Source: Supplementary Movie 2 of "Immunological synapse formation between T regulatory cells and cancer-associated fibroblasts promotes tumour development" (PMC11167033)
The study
The authors examine how cancer-associated fibroblasts (CAFs) and regulatory T cells (Tregs) from mice behave towards each other, using tumour models, tissue staining and co-cultures of isolated cells.

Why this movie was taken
It is the vehicle condition of a co-culture test, without the ovalbumin peptide OVA323-339; a companion movie has the peptide. CAFs isolated from Day 15 mouse tumours were left to attach overnight in a chamber slide. Tregs (CD4+CD25+GITR+Vα2+Vβ5.1+) sorted from OTII mice, whose T cell receptor recognises this peptide, were then added freshly at a stated ratio of 1:4. For tracking, the authors set the Treg diameter at about 8 µm. Single greyscale transmitted-light view, with no fluorescent marker or colour. The methods give one image every 5 min for 7–8 h at 37 °C; the file has 84 frames and plays at 4 frames per second. No clock is printed. Scale bar: 100 pixels; its length in µm is not given.

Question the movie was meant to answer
Without the peptide, how do the Tregs move, and do they contact the CAFs and for how long?

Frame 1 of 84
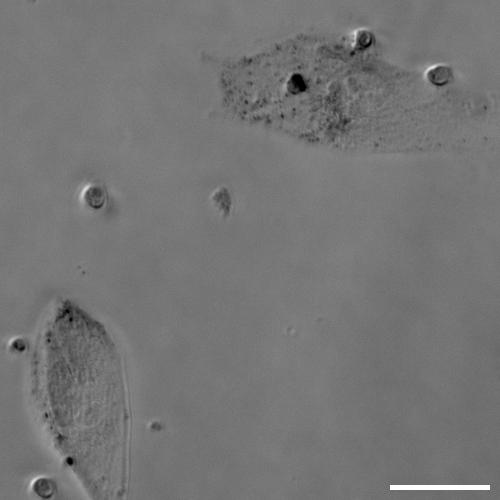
Two kinds of cell share this chamber: cancer-associated fibroblasts, which grip the surface and spread, and the much smaller regulatory T cells, about 8 µm across, which attach weakly and can crawl by rapid actin-driven shape change. T cells generally scan other cells through brief touches. If the receptor finds its peptide on MHC class II, adhesion strengthens and the cell tends to stop. The OTII receptor recognises OVA323-339, so the peptide condition asks whether CAFs can present antigen and hold Tregs. Here no peptide is added, so the movie should reveal baseline motility and any contact driven by adhesion molecules, chemokines, chance or other ligands.

At the start, the CAFs are flattened and well attached, with granular cytoplasm and broad, tapering bodies, as expected after a night of adhesion. One lies alone; the lower one shows a second outline inside its margin, so it may be two overlapping cells. The cells that are probably Tregs are scattered and mostly round, suggesting they have only recently settled and are not yet strongly polarised. One sits at the margin of the upper CAF and another lies close to its edge; others lie on open substrate. A small, irregular body between the CAFs could be a crawling Treg or a fragment, and the dense, dark body over the upper CAF may be a dying cell. A single frame cannot separate binding from chance overlap.

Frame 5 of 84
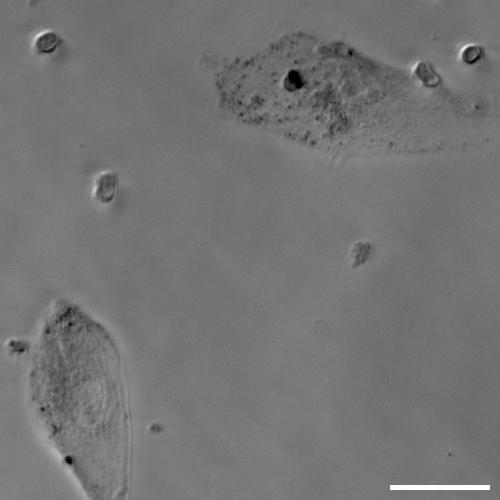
Without the peptide, the Tregs behave as individuals: one CAF contact breaks while another persists. The Treg at the upper CAF's margin let go within about 5-10 min, passed the neighbouring Treg and moved about four cell diameters in 20 min. Taking 8 µm per cell, that is nearly 2 µm/min, a plausible crawling speed, and the short touch fits scanning without a stop signal. The neighbour stayed at the CAF edge for all 20 min and went from round to angular to elongated. It is probably remodelling its actin and adhering, perhaps through integrins, so lingering does not by itself imply antigen recognition.

The irregular body between the CAFs travelled farther, roughly 50 µm, changing outline and turning. It lacks the bright rim that marks the rounded Tregs, and it covered more than half of this path in one 5-min step, so a flat fragment carried by fluid is at least as likely as a crawling cell. The Treg in the open elongated but barely advanced. One round cell left view and another appeared, by crawling or floating. The CAFs stayed anchored, and the small cell beside the lower one turned lumpy, possibly dying.

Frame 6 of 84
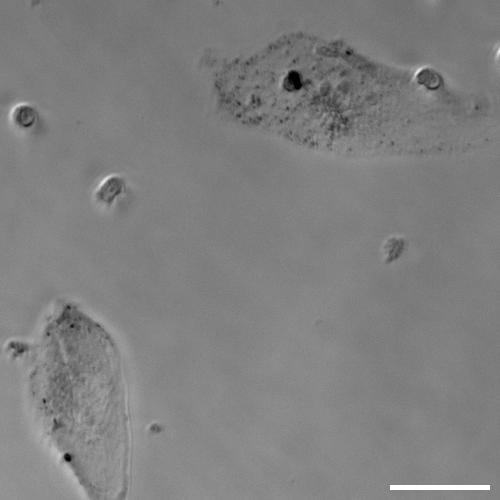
The Treg at the upper CAF's margin is still attached after about 25 min, but it is reshaping rather than settling into a flat, spread contact. Over these 5 min it shortened from an elongated form into a compact, two-lobed one while staying at the same spot on the CAF. This suggests active cortical actin and myosin above a small adhesive patch. With no peptide added, integrins or another ligand could hold it, and a long touch can evidently occur in this baseline.

The Treg that left this CAF continued away and is now leaving view, with no return to it. The irregular flat body between the CAFs advanced roughly 12 µm, near 2.4 µm/min, a speed that crawling or drift could equally give. The Treg in open space bent and notched its outline but barely moved, so shape change alone does not produce travel. The round cell nearby either moved about 5–6 µm/min or was replaced by another; 5-min sampling cannot tell. The CAFs stayed anchored.

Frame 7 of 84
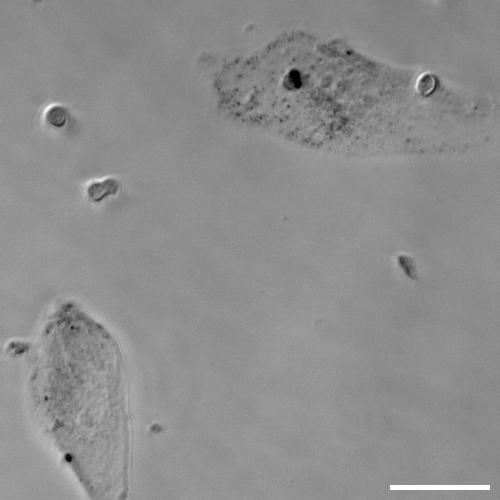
Without peptide, the CAF contact continues at about 30 min but still shows no sign of spreading. The Treg at the upper CAF's margin has pulled its two lobes back into one compact oval and shifted only about 2 µm. This fits a small adhesive patch under a cortex that contracts and relaxes, though overlap alone cannot prove a bond. The Treg that left this CAF is now out of view, so its touch remains brief.

The irregular flat body advanced about 8 µm farther from that CAF and now looks narrow and tapered. A crawling cell could polarise like this, but a thin fragment seen edge-on as it turns would look the same. The Treg in open space became waisted and two-lobed while shifting about 3 µm; its cortex is probably constricting, and one frame does not show division. The round cell moved about 11 µm without visible polarity, so it may be loosely attached and drifting, or crawling between samples. The CAFs held position while granules rearranged inside the upper one, suggesting ongoing organelle transport.

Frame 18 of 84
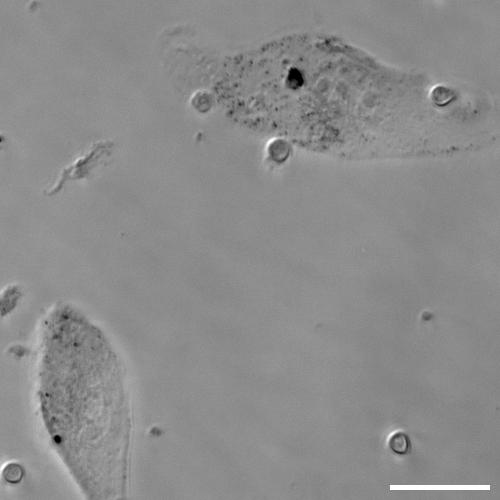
Without added peptide, Tregs still reach the upper CAF, so encounters do not require OVA. Over 55 min both open-substrate Tregs crossed roughly 50-60 µm, met, and separated near the CAF. One now touches its lower edge and the other its blunt end. They passed through lobed, angular and rounded forms, and one backed away from the CAF before returning, so they were probably crawling, although identities are uncertain where they met. Small debris and a thin, flattened strand now move in much the same direction at about 4 µm/min, so drift may have carried them part of the way. A shared direction could also reflect a CAF chemokine, but two cells cannot separate these.

The Treg on the CAF's opposite side, still there at about 85 min, elongated, rounded and shifted several micrometres, so it is probably held by a mobile adhesion rather than arrested.

The CAF extended a thin, ruffled sheet about 20 µm beyond its blunt end, probably an actin-driven lamellipodium, which began before the Treg settled beside it. The strand has a broad end and a trailing tail, but because it travels with the debris it is probably not a crawling cell.

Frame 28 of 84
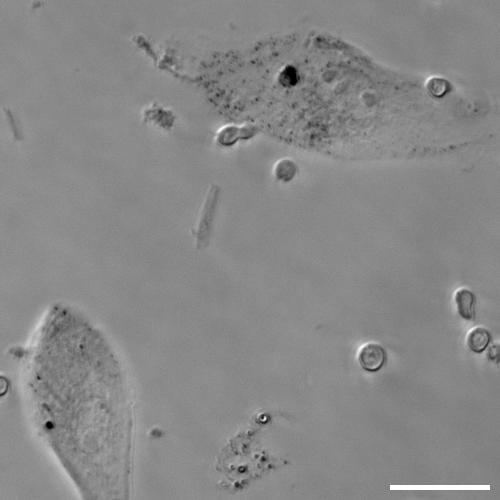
Without peptide, Tregs make three kinds of CAF contact: one persistent, one intermittent, one lost. The Treg on the upper CAF's far margin remains after about 135 min, cycling between round and tapered forms, so its attachment outlasts repeated cortical remodelling.

On the near side, the two Tregs came together within 10 min, stayed paired for about 15 min while swapping positions, then separated. Judging by appearance, the former blunt-end Treg now lies off the CAF; its partner drew slightly away, then pushed a lobe back to the edge, fitting a weak, renewable touch.

Other round cells travelled in much the same direction at roughly 1-2 µm/min, so slow drift probably brings cells toward this CAF, which weakens the chemokine idea.

The drifting strand probably lodged at the CAF's blunt end and has stayed tethered there for at least 40 min, though a CAF protrusion is possible. A second ragged body covered about 80 µm and is now close to this CAF. Both, like the newly arrived broad, granular body, may be remnants carried by fluid rather than Tregs.

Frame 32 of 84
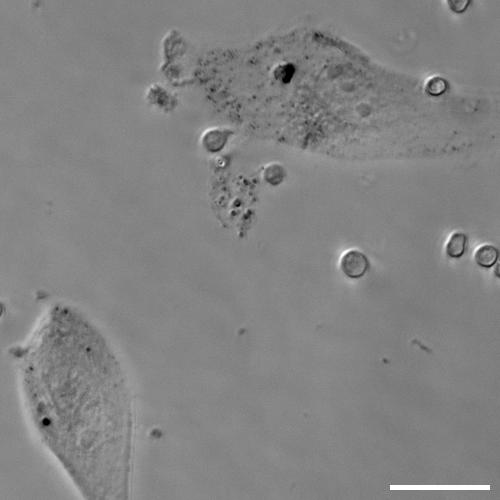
The Tregs beside the upper CAF are probably anchored, because they hold their places while unattached material is carried past. The granular body covered about 100 µm in 20 min, at a nearly constant 5 µm/min with its granule pattern preserved. That fits a passive cell remnant or aggregate better than a crawler. Free round cells drift the same way, more slowly.

Against this background, the far-margin Treg stays in place at about 155 min, swelling, elongating and rounding again. The near-side Treg pulled in its lobe, put a tail out away from the CAF, then extended a narrow projection back toward it, moving only about 8 µm. This active cortex with repeated probing suggests a small adhesion, without the flat spreading expected of strong receptor engagement. Its partner stayed round and close by, probably held by the substrate.

The strand at the blunt end folded inward but remained tethered, beside the ragged body. Such proximity may reflect drift rather than attraction.

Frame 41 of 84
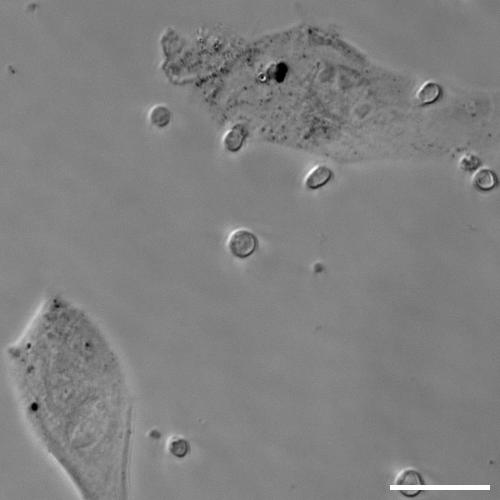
Without peptide, one Treg stops at the upper CAF while its companion passes by. Two came along the near margin together at about 170-185 min: an elongated one skirted it at nearly 2 µm/min without stopping, whereas a round one, carrying a lumpy fragment, halted where the CAF tapers and by 200 min rests there with the fragment against the edge. The same drift thus delivers cells that stay and cells that do not.

The larger round cell in the open barely moved for about 25 min. It then trailed a tail, probably a uropod driven by actin-myosin contraction, became branched, and covered about 20 µm in 5 min (4 µm/min). It was round again by about 200 min. That burst shows true motility on top of the drift.

The far-margin Treg remains, while the near-side cell repeatedly extends, constricts and rounds within about one body length, now overlapping the CAF edge with a lobe. Its round partner, which I thought substrate-held, apparently met the edge, then drifted past at roughly 1-2 µm/min. The granular remnant lodged at the CAF's blunt end, and a vesicle settled beside the dense body; surface capture or uptake is possible, but this view cannot distinguish them.

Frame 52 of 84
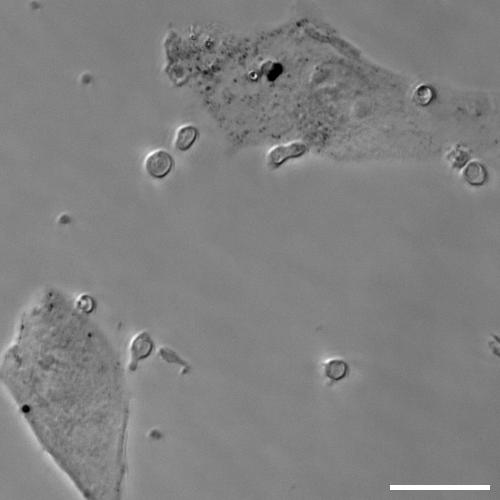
The Tregs keep turning over on the CAFs without peptide: new contacts form while an old one is lost. By about 255 min, the far-margin Treg still holds the upper CAF and keeps reshaping, and the Treg with the lumpy fragment has stayed at its tapered end for about an hour. At the near edge, several Tregs crowd together within 20 min and their identities blur, so the near-side cell I called anchored can no longer be traced.

The lower CAF gains a contact: a small round Treg moved up alongside it, met its upper end around 235 min and has stayed for about 20 min, probably through adhesion. A second Treg near its flank extends and retracts a tail, suggesting active cortical contraction. Debris crosses at roughly 4 µm/min, and a large round cell at about 2 µm/min in the same direction, passing the upper CAF without stopping. Drift therefore probably brings many Tregs to CAFs, while adhesion decides who stays.

The lower CAF now looks like two overlapping cells, one probably entering mitosis. Its central oval nucleus, clear at 235 min, has lost its outline by about 245 min, as when the nuclear envelope breaks down. A separate nucleolus nearer the upper end marks a second nucleus that is still intact.

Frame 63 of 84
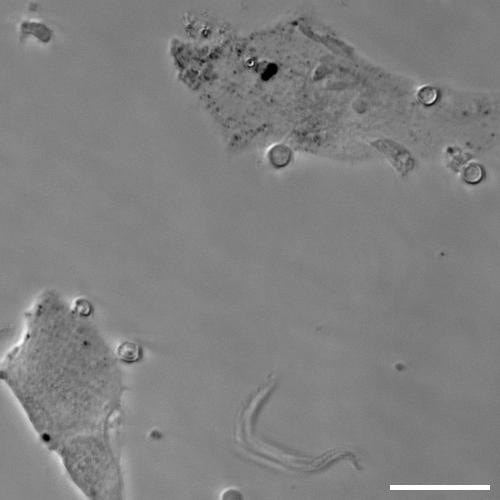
One of the two overlapping lower CAFs divided with Tregs attached. A faint transverse plate, probably aligned chromosomes, at about 260-265 min became two separated bands by 275 min, as in anaphase, and the margin bulged nearby. Within 5 min a furrow crossed between them, as expected of an actin-myosin ring. The mother never fully rounded, so she probably kept much of her substrate adhesion. The nucleolus nearer the upper end persisted throughout, so it belongs to the second cell; it fades by about 305 min, and that cell may be entering mitosis too. The lower daughter is clear, but the upper one cannot be outlined where this cell overlaps her.

The Treg at the upper end stayed through division, about 75 min in all. The tailed Treg reached the flank by about 260 min, became compact, stepped off at 305 min and was back 5 min later.

On the upper CAF, the far-margin and tapered-end Tregs stayed, while the near-edge Treg stood off the margin at 300-305 min and then returned. A flat drifting fragment lodged on this CAF at about 270 min. An open-substrate Treg, probably the same cell throughout, covered roughly 130 µm in 45 min, sometimes tailed, and passed without stopping. Lasting, renewed and missed contacts thus coexist without added peptide.

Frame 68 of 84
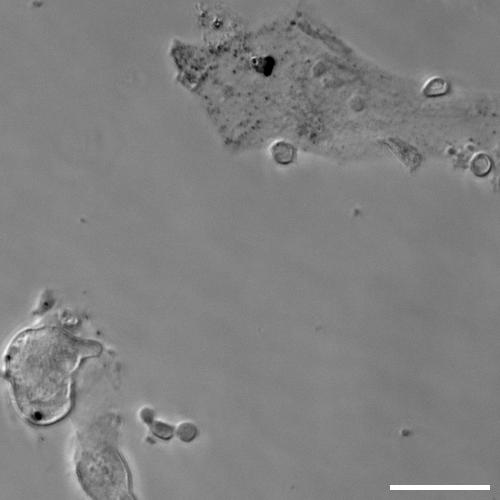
The second lower CAF, which overlapped the one that divided, is losing its grip and rounding up, and its Treg contacts are coming apart with it. From about 315 min its margins pull inward, fastest over the last 10 min, leaving a stranded tip, fine strands and patches where adhesions stayed behind. A thread toward the earlier division's lower daughter thins and is no longer visible by 335 min, when broad lobes bulge from the body. Mitotic rounding is the likeliest cause, because this cell's nucleolus had already disappeared; cells in culture dismantle focal adhesions at mitotic entry (PMC9106588). Stress or early death remains possible. The retreat uncovers a thin, flat sheet beside it, probably the upper daughter of the earlier division, though it could be material left behind.

The upper-end Treg stays among the residue as the margin retreats and becomes flatter and irregular, perhaps failing. The flank Treg loses contact as the edge withdraws, then leaves; an elongated cell beside a round one about 25 µm away, against the drift, may be it. Contact can thus end from the CAF's side.

On the intact upper CAF, the far-margin, near-edge and tapered-end Tregs remain, the first two still reshaping.

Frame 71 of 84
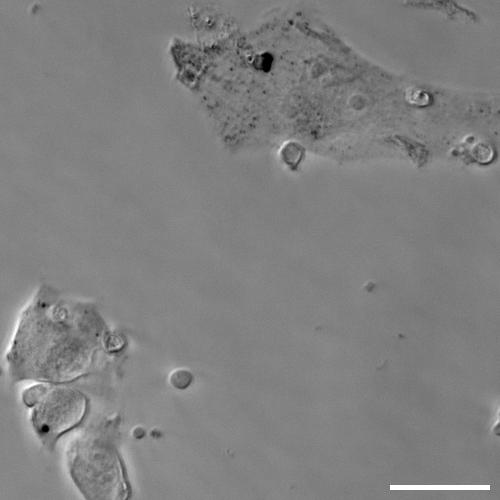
The rounded lower CAF is completing division, so mitotic rounding now explains its retraction better than stress or death. By about 340 min a cleft, probably cut by an actomyosin ring, separates a larger upper body from a smaller lower one. The upper daughter flattens within 10 min, spreading back over residue left by its mother, while the lower stays compact with a bleb and a pointed tip. This is the second division in the overlapping lower CAFs, about an hour after the first: two neighbours divided in turn, one almost flat and the other after strong retraction.

Treg contact recovers as the daughter respreads. Her margin reaches the upper-end Treg, now overlapping her. The elongated Treg, probably the one lost from the flank, covers about 20 µm in 5 min, meets her edge by 345 min and becomes compact there; drift may have helped.

On the upper CAF, the far-margin Treg moves roughly 7 µm inward over the cell body, the near-edge Treg extends a point outward, and the tapered-end Treg edges about 4 µm onto the CAF beside its breaking fragment. Without peptide, contact is still mobile.

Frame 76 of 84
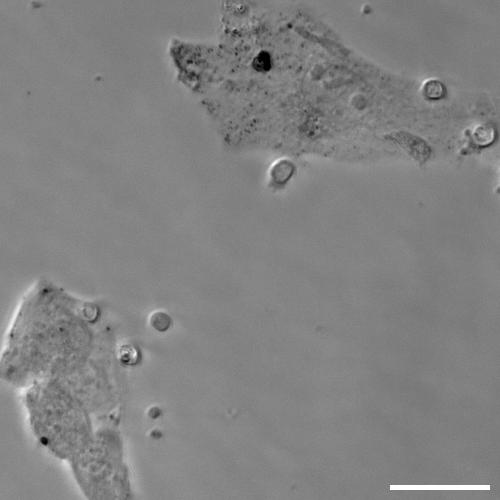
Both new daughters of the second lower CAF are respreading, as cells do when leaving mitosis. By about 360 min the lower daughter has lost her bleb and flattened against the neighbouring CAF. By 365 min granular cytoplasm shows in the thin sheet beside the upper daughter. This is probably the earlier division's upper daughter thickening or spreading back out, though the new daughter may have spread over her mother's residue. Cortical tension is probably falling while new adhesions and actin-driven protrusion take over.

Treg contacts adjust to this. The upper-end Treg moved about 11 µm across the upper daughter to her margin. The one at her side stepped off at 360 min, then pointed back and regained the edge within 5 min, perhaps along a tether. A round Treg passed nearby without touching.

On the upper CAF, the far-margin Treg's inward move proved temporary: it stretched, became two-lobed and rounded up back at the margin. The tapered-end Treg moved about 7 µm farther over the CAF. The near-edge Treg slid outward about 7 µm and may be losing contact, so even long-lasting attachments remain loose without peptide.

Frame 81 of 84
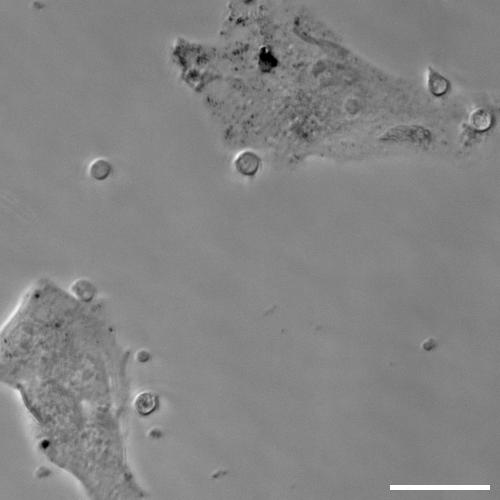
The near-edge Treg breaks and remakes its CAF contact. It stands off the upper CAF's edge at about 380-385 min, regains it by 390 min and becomes round there, about 12 µm along the edge. Without peptide, its hold is probably a weak adhesion that can slip and re-form. The far-margin Treg also stays, now drawing a point away from the CAF. The tapered-end Treg has advanced about 5 µm more and now lies well inside the CAF's outline, so this contact deepens while the others slip.

On the lower CAFs, the side Treg travels about 13 µm along the respreading margin in 15 min, then steps off by 395 min and remains just outside. Its path runs against the drift, so it is probably crawling, guided by the edge or by residue. The upper-end Treg slides outward and stops, still touching the margin. A round Treg passes untouched at roughly 2.4 µm/min with the drift.

The lower CAFs keep flattening: gaps between them narrow and straight ridges appear along the flank, perhaps actin bundles or membrane folds formed as adhesion and tension return after mitosis.

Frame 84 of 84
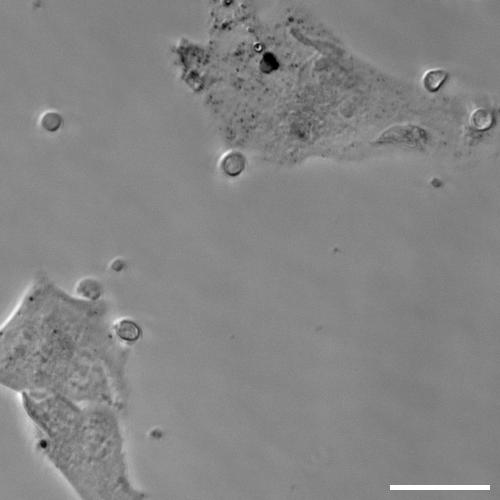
In the last 15 min, the Tregs keep breaking and remaking CAF contacts without peptide. The far-margin Treg rounds at the upper CAF, shifts about 11 µm outward by 410 min, then is back and angular 5 min later. That recoil suggests a flexible tether or renewed crawling, so its roughly 7 h association is a series of holds rather than a stable arrest. The near-edge Treg slips about 5 µm along its margin and stays round. The tapered-end Treg stays over the CAF, more than 3.5 h after it arrived and about 20 µm inward of where it first settled; it could be crawling over the CAF or riding on its surface.

The side Treg waits, then runs back along the lower CAF at up to 3.6 µm/min, touching the upper daughter again by 415 min. It now travels with the drift, as nearby debris does, so released adhesion may explain this better than crawling. The upper-end Treg stays.

The lower CAFs develop a clearer border as their gap closes, fitting continued respreading. Overall, Tregs can touch CAFs briefly or for hours without added peptide; adhesion is sufficient to explain this, but its ligands are not visible.

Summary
Fibroblasts (CAFs) are anchored, slowly remodelling cells, while Tregs are small and weakly held, and reach them by drift as well as by crawling. Without added peptide, one Treg left the upper CAF within about 5-10 min, while its neighbour stayed at the far margin for almost the whole 415 min, repeatedly rounding, elongating and shifting without spreading flat. Such reshaping probably reflects actomyosin contraction above a small adhesive patch. Another Treg, arriving with a lumpy fragment by about 200 min, stayed at that CAF's tapered end to the end and moved about 20 µm inward over it. At the near edge, Tregs came, crowded and left, so long single-cell histories are uncertain there.

The upper CAF extended a thin sheet by 85 min. The lower CAF was two overlapping cells that divided about an hour apart. The first stayed flat: its nucleus lost its outline by about 245 min, chromosomes separated by 275 min and a furrow formed by 280 min. The second, whose nucleolus was visible until about 300 min, retracted and rounded from 315 min, was cleaved by about 340 min, and its daughters respread by 415 min. Tregs lost and regained contact as these margins moved.

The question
The movie answers partly. Tregs do contact CAFs without peptide, for minutes to hours. Frames 1-7 show one brief touch beside one persistent contact, which continues through frames 18, 41, 71 and 84 for about 7 h. Frames 41-84 show the tapered-end Treg on the same CAF for more than 3.5 h, and frames 52-84 a Treg near the lower CAFs' upper end for roughly three hours, though the CAF itself withdrew temporarily. Other Tregs passed untouched (frames 63, 81).

Movement was mostly slow shape change and short displacements, about 1-4 µm/min when travelling, and drift inflates some tracks. Overlap cannot prove adhesion, crowded cells lose identity, and few CAFs are visible. The peptide companion movie also shows a Treg at one CAF's tip in frames sampled from start to finish, so one long contact does not separate the conditions; an effect of peptide needs counts over many cells.

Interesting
First, Treg contacts follow the CAF's mitotic adhesion cycle: the second cell's withdrawal frees one Treg, and respreading recovers contact (frames 63-76), whereas the first cell's flat division left the Tregs in place. The degree of mitotic rounding could therefore decide whether contact is reset. I am confident in the sequence and in two separate divisions, but unsure of cause and of the outline of the first division's upper daughter. Labelling chromatin, membrane and Tregs across many divisions would test this.

Second, the far-margin Treg wanders several micrometres and returns for 7 h, including an 11 µm excursion and recoil, while the tapered-end Treg advances over the same CAF. This could mean a flexible membrane tether, repeated local crawling, or carriage by the CAF surface. I am moderately confident in the paths and unsure of mechanism. Membrane dye, faster imaging, and blocking integrins or MHC class II would separate these.

Third, the upper CAF collects drifting material: a strand lodged at its blunt end by about 95 min, a granular body at about 175 min with a vesicle coming to lie beside its dense body, and a flat fragment at its near margin from about 270 min. This could be surface trapping or uptake; I am unsure. Labelled debris, a pH-sensitive dye and z-stacks would tell.

